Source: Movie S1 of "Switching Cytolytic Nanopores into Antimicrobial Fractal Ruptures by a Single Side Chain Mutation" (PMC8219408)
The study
The authors design very short, helix-forming peptides of arginine and leucine that differ at one central position, alanine (bienA series) or lysine (bienK series). They test what each does to model membranes, lipid vesicles, bacteria and red blood cells.

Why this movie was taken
To follow over time how one lysine peptide, the 11-residue bienK11 (0.3 µM), acts on a membrane. There are no cells. The sample is a single supported lipid bilayer on mica, made of DLPC/DLPG (3:1 molar ratio) as an anionic mimic of a microbial membrane, imaged in buffer at room temperature by atomic force microscopy (Peak Force Tapping). There is no fluorescent marker: the images are surface topography, so colour reports height (normally brighter is higher; no colour scale is given for the movie). Single panel, 7 frames, about 8 min per image, recorded over about 1 hour; no clock is printed. Whether the first frame precedes peptide addition is not stated. Scan size is given as "5 µm2", probably 5 × 5 µm; no scale bar. Each image is built line by line.

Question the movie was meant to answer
Does the bilayer surface change after the peptide is added, and if so, in what form and how fast?

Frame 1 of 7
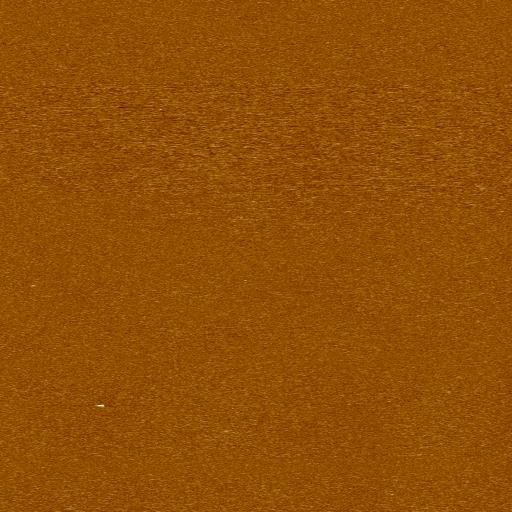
The system is a single fluid sheet of lipid, two molecules thick, resting on mica with a thin film of water probably between them. Zwitterionic DLPC makes up three quarters of it, and DLPG supplies the negative charge that marks many bacterial membranes. Both lipids carry short, saturated 12-carbon chains that melt near or below 0 °C, so at room temperature they should mix and diffuse freely in a thin bilayer. bienK11 is cationic: its arginines and central lysine should draw it to DLPG headgroups, and on folding into a helix its leucines can wedge among the chains. The experiment asks whether that binding leaves the sheet intact, thins it, opens pores, or strips lipid away; each would alter surface height differently.

At present the bilayer looks continuous and essentially featureless, with no resolvable holes, steps or lipid domains across the field, as expected of one well-mixed fluid phase. The rougher band runs along the scan lines, so it is probably noise rather than a membrane texture. One tall speck is probably a small particle or vesicle resting on the sheet. Peptide may or may not be present yet; bound molecules too small or too mobile to resolve could leave the surface looking this flat.

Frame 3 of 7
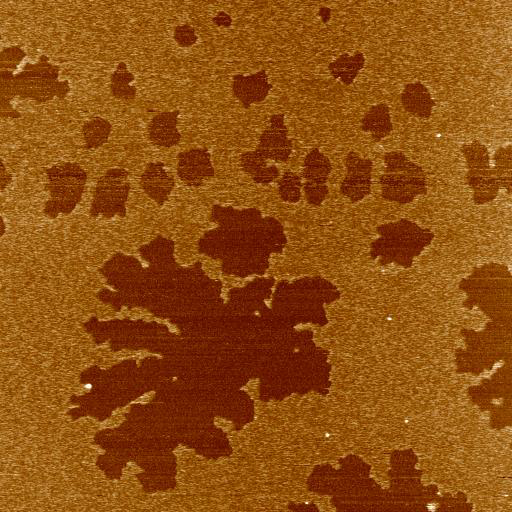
The bilayer is now losing height in discrete, spreading patches, the form expected if bienK11 breaks or thins the membrane from separate starting sites. The sheet was still unbroken in the image just before this one, so within at most about 16 min at any point (if the images run back to back) it has gained compact depressions 100-600 nm wide and a lobed one about 2.7 µm across, taking the scan as 5 µm wide. They lower about 30% of the area. If the large patch spread from one centre, its edge ran at 80 nm/min or more; merging of neighbours would need less. Sharp steps and flat floors suggest one defined lower level: bare mica, a single remaining leaflet, or a bilayer thinned by inserted helices. With indolicidin, half-depth defects were read as loss of the top lipid layer (PMC8465339). Without a height scale, I cannot separate these.

Line tension should round edges in fluid DLPC/DLPG. Instead, taller membrane persists as inward-pointing strips and small islands between lobes, so bound peptide probably stabilises the edge or local pinning makes the front advance unevenly; in ruptures of stacked bilayers, similar threads are left at pinned points (PMC5102442). Patches grow larger from one end of the scan toward the other, so much of their size spread probably reflects continued growth while the image was being built, with different starting times adding the rest.

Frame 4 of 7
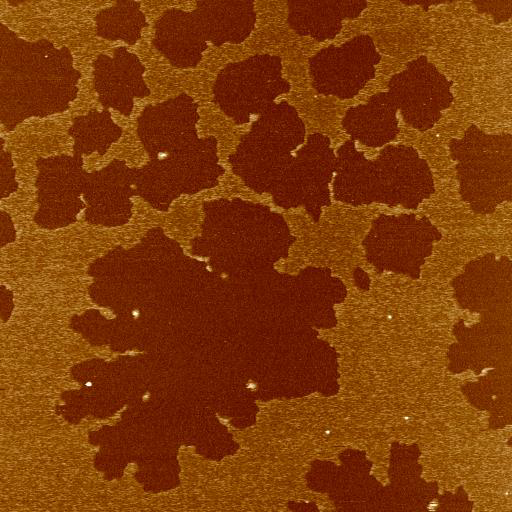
The bilayer goes on losing height, now mostly by enlarging and merging existing patches; only one or two clearly new ones start inside the field. The lowered area has grown to half the field. Separate depressions have fused, reducing the remaining sheet between them to a network of narrow necks. Bound bienK11 probably acts most strongly at exposed edges, where lipid packing is already disturbed.

Edges in the upper part retreat about 150 nm, several-fold enlarging the small patches there, while lobes near the bottom move only about 20 nm (if the scan is 5 µm wide). The gradient probably reflects alternating scan directions, which would leave up to 16 min between passes at the top and almost none at the bottom, so it need not mean that the large patch has stalled. Read that way, the edge retreats at roughly 10 nm/min everywhere, far slower than the large patch must have opened if it spread from one centre.

Inside the lobes, several membrane strips have broken up, leaving compact beads taller than the sheet. Edge tension is probably gathering leftover lipid and peptide there. Beads could form whether the floor is bare mica or a remaining lipid layer, so they do not settle which it is.

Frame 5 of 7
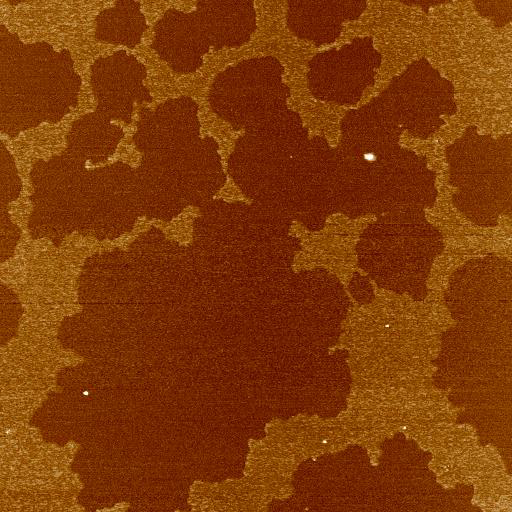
The bilayer keeps losing height at existing edges, with no clear new patches. Fusion now turns separate depressions into one connected lower region, and lowered membrane covers roughly 65% of the field. Taller membrane survives as bridges, tapering tongues and a nearly isolated island. Lobes near the bottom advance by about 120 nm, and by 200 nm in places (if the scan is 5 µm wide), while top patches barely change, reversing the previous gradient and supporting alternating scan directions as its cause. Allowing for that timing, edges still retreat at roughly 9 nm/min, so the peptide's action on an existing edge has hardly slowed.

The strips between lobes have mostly been consumed, and most tall beads are gone from the lowered floor; one large new aggregate sits near a destroyed wall. Peptide-lipid material probably detached, spread into the floor or was swept away by the tip. bienK11 could be disrupting only the upper leaflet, leaving a thinner lipid layer behind, or removing both. The fluid sheet does not reseal, so bound peptide probably makes edges cheap enough to keep retreating.

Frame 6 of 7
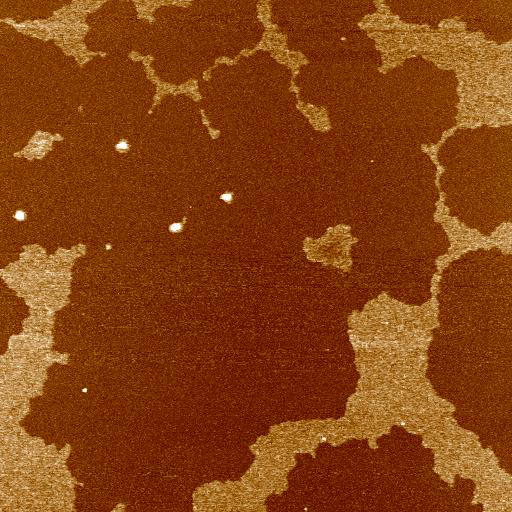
The bilayer's tall network is breaking apart as its edges retreat, leaving about a fifth of the field at the original level. The small closed depression has joined the main one and most walls beside it are gone, leaving tongues, thread-like bridges and detached islands. The broad blocks show no clear new holes, so bienK11 probably acts mainly where an edge already exists; narrow walls vanish first because they are eroded from both sides. Edges retreat about 60 nm in the upper and middle parts and about 40 nm near the bottom (if the scan is 5 µm wide). That tilt agrees with alternating scan directions, but more weakly than before.

The newly detached central island is an exception to edge-only loss: its interior, level with its margin in the previous image, has dropped in a patch to an intermediate height, while its rim stays near that of intact sheet. Thinning or loss of part of one leaflet could produce this.

Several large aggregates now stand on the left-hand floor where walls were lost, probably peptide-lipid remnants. The earlier large aggregate is gone, so at least some are mobile or removable, whereas a few small specks stay fixed. The flat floor still cannot distinguish bare mica from a residual lipid layer; its overall brightening toward the top is probably image levelling.

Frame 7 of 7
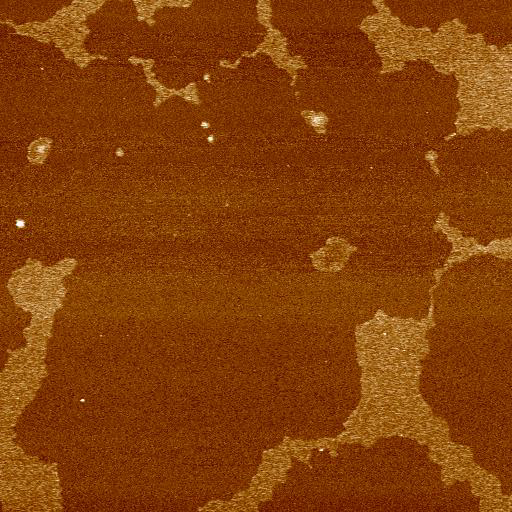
The bilayer is still eroding from its edges, but more slowly, with roughly a sixth of the field left at the original height. Walls near the bottom narrow while the broad upper-right block barely changes, as alternating scan directions predict; even so, the bottom edges retreat only about 60 nm (if the scan is 5 µm wide), half as far as in the previous comparable interval, and those midway up the field also slow by about half. Because each stretch of edge is slower, a shorter total edge cannot be the whole reason; free bienK11 may be running low, or the surviving membrane may be better pinned.

The thinnest membrane fails first: the thread on the right has snapped, one hanging tongue has become two beads, and another has detached as an island. Two small islands now have tall cores, so edge tension probably gathers peptide-loaded lipid into piles. Most of the earlier large aggregates have shrunk or vanished, suggesting that such remnants are temporary. The edge of the left-hand block has also smoothed, so the lipid is probably still fluid.

The central island has shrunk but keeps a rim near the height of intact bilayer around an interior that lies between rim and floor, so the intermediate level is lasting rather than a passing flicker. The floor shows no deeper level, and bare mica and residual lipid both remain possible.

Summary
A fluid DLPC/DLPG bilayer rests on mica. Cationic bienK11 should bind its anionic headgroups and wedge leucines among the chains. In frames 1 and 2 (0-16 min) the sheet is continuous. By frame 3 (about 16-24 min) separate patches have dropped to one lower level across roughly 30% of the field, including a lobed patch about 2.7 µm wide if the scan is 5 µm wide. Few new patches follow. Existing edges retreat, and neighbouring patches fuse, lowering half the field in frame 4 (about 24-32 min), 65% in frame 5 and 78% in frame 6. By frame 7 (about 48-56 min) only a sixth remains tall, and edges retreat at about half their earlier speed. Narrow walls fail first because they erode from both sides; their remnants gather into temporary, probably peptide-lipid, aggregates. Bound peptide probably stabilises the exposed edges, so the fluid sheet does not reseal. Alternating scan directions probably make local rates look uneven.

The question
Partly. The surface clearly changes: lowered patches start at separate sites, spread by edge retreat and merge, until the original bilayer survives only as narrow bridges, islands and a few broader blocks. Frames 1 and 2 show the intact sheet, frame 3 the patches, frame 5 their fusion and frames 6 and 7 the fragmentation. Lowering began abruptly between the passes of frames 2 and 3 and reached about 84% of the field within the hour. The true lag is unknown because the time of peptide addition is not stated; it could fall just before frame 3. The form is also incomplete: without a height scale, the floor could be bare mica, one remaining leaflet or thinned bilayer. With no peptide-free control here, the movie alone cannot exclude tip damage or spontaneous dewetting.

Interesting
1. Patches start in a burst, then mostly grow, and more slowly. The large patch opened at 80 nm/min or more if it spread from one centre; later edges retreat at roughly 7-10 nm/min, then about 3-4 in the last interval. Starting a defect may be harder than extending one, and peptide may be used up. I am fairly confident of the pattern, less of the first speed (merging would lower it) and the cause. Several early patches line up roughly along the scan direction (frame 3), so the tip may help start them. Test: faster imaging from a known time of peptide addition, varied dose, unscanned areas and peptide-free controls.

2. The central island is level in frame 5 but has an interior between rim and floor in frames 6 and 7. It may be thinned by peptide or missing part of one leaflet. I am confident of the lasting third level, not of its cause: one island, no height scale. Test: calibrated height profiles, force curves through island and floor, and leaflet-specific labelled lipid.

3. Thin strips collapse into tall piles, most of which shrink or vanish by the next image. Line tension may gather peptide-loaded lipid that then detaches; tip sweeping is an alternative. I am confident of the turnover, unsure of the mechanism. Test: labelled peptide and lipid with simultaneous fluorescence, lower scan force, and analysis of the buffer for released lipid.

